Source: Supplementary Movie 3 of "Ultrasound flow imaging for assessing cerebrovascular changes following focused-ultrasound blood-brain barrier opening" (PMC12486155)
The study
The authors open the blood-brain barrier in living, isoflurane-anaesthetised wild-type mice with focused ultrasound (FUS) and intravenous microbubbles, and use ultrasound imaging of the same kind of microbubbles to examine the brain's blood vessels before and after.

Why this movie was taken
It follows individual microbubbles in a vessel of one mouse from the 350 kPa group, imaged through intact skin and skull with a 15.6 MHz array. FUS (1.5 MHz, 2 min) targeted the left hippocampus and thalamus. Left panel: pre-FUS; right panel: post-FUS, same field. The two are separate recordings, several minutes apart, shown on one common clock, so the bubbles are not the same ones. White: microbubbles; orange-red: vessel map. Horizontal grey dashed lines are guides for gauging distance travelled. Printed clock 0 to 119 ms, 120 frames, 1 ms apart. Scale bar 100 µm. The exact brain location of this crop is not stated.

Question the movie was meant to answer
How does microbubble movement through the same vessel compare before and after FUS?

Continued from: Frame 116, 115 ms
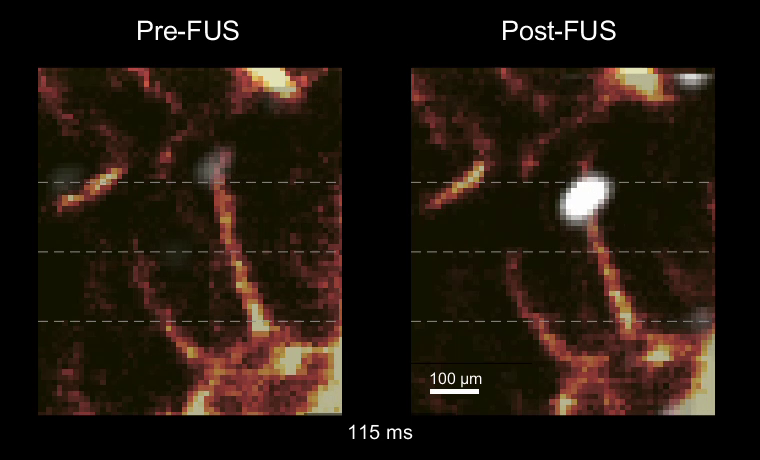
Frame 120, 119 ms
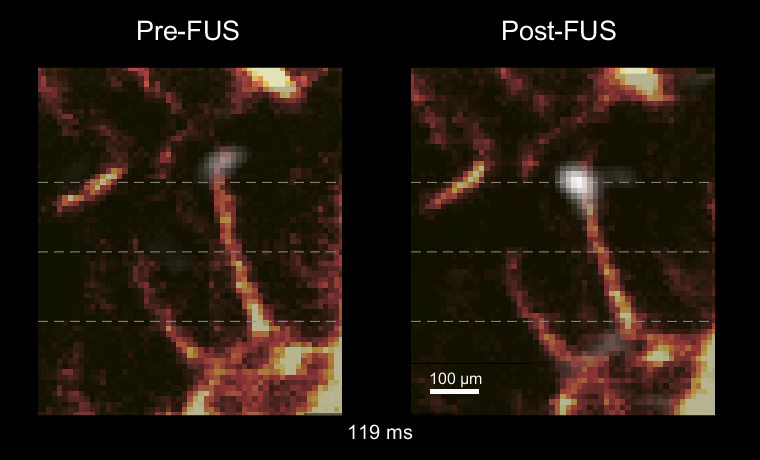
Blood in the central vessel is carrying its post-FUS bubble upward again. The bubble rises about 30-40 µm, mostly between 116 and 118 ms, and reaches the upper guide before dimming. That is a spurt of very roughly 8 mm/s, though its changing outline adds uncertainty. Before FUS, the bubble still hovers at the mapped upper end, its apparent 10 µm rise within the scatter. The lead, now about 40 µm, is therefore shrinking largely because that bubble has run out of mapped vessel.

Faint post-FUS signals again come and go around the vessel's mouth without climbing, so fresh entry remains unproven.

Across the movie, blood stayed in transit both times, and each track wobbles by only about 10 µm around a nearly straight climb. That climb averages about 3.3 mm/s before FUS, up to the vessel's end near 97 ms, and 2.0 mm/s after. The upper guide was reached near 86 ms before and 118 ms after. If each track is one bubble, passage was therefore clearly slower after FUS, and not blocked. Identity swaps, streamlines and unmatched heartbeat phase could still produce the difference, so one pair shows slower passage without showing that FUS caused it.

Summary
A small brain vessel carries blood upward from a larger vascular territory, and micrometre-sized bubbles confined to the bloodstream report its flow. Each panel starts at 0 ms with a bubble near the vessel's lower end. By 30 ms both had advanced, with the post-FUS one slightly ahead; by 45 ms they were level. The pre-FUS bubble passed the middle guide for good near 52 ms and reached the upper guide near 86 ms, then hovered where the mapped vessel ends. The post-FUS bubble crossed the middle guide near 63 ms, nearly stalled from about 70 to 88 ms, then moved again and reached the upper guide near 118 ms. Both climbs are close to straight lines, wobbling by about 10 µm. Blood flow therefore persisted after FUS, but more slowly along this track. Bubbles crossed the lower territory more often after FUS than before, which may reflect bubble dose rather than flow, and none visibly climbed in behind the leader. Fading, merging and overlapping echoes leave bubble identities uncertain. The movie cannot show barrier opening, leakage or vessel tone.

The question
Answered for this pair: both bubbles moved up the same vessel, and the one after FUS was slower. Straight-line fits give an average climb of about 3.3 mm/s before (to 97 ms) and 2.0 mm/s after. Passage to the upper guide, about 280 µm above the lowest, took roughly 86 and 118 ms. The lead was not constant: post-FUS was ahead at 30 ms, pre-FUS by about 105 µm at 86 ms, and by only about 40 µm at 119 ms, after the pre-FUS bubble had reached the end of the mapped vessel. The 63, 86, 97 and 119 ms frames show the difference best. The study's companion recording from a 250 kPa mouse points the same way, with the post-FUS bubble about a third slower. In other work, vessels constrict for up to 5-15 min after ultrasound (PMC12680594), which could slow flow, but no calibre change is measured here. One track per condition, with unmatched heartbeat phase and streamlines, cannot attribute the slowing to FUS; blockage is unlikely.

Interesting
First, the pre-FUS advance wobbles about every 15 ms, or every 49 µm of travel. A heartbeat lasts roughly 150 ms under isoflurane (implied by rates in PMC4760442), so the pulse is not the cause. Half the 15.6 MHz wavelength is also about 49 µm, so echo interference is the likeliest explanation. The post-FUS track shows no clear repeat. Confidence is high that the 15 ms wobble is not cardiac, moderate for interference. Imaging the same vessel at another frequency would test it: an interference pattern would change its spacing, whereas real flow changes would not.

Second, the pre-FUS bubble hovered at the vessel's mapped upper end from about 97 ms. The vessel probably turns out of plane or divides there, although local slowing is possible. Confidence is moderate. Volumetric ultrasound or two-photon angiography would show its course.

Third, the side branch below the large upper vessel looks more continuous in the post-FUS map, while some faint vessels at the margins look sparser. Blood may have been redistributed among small branches. Unequal bubble sampling is likelier, and the vessels also sit about 10 µm sideways between the two maps, so a slight shift of the imaged field may contribute. Confidence is low. Maps with matched bubble counts, sham-FUS controls and repeated imaging would separate these.

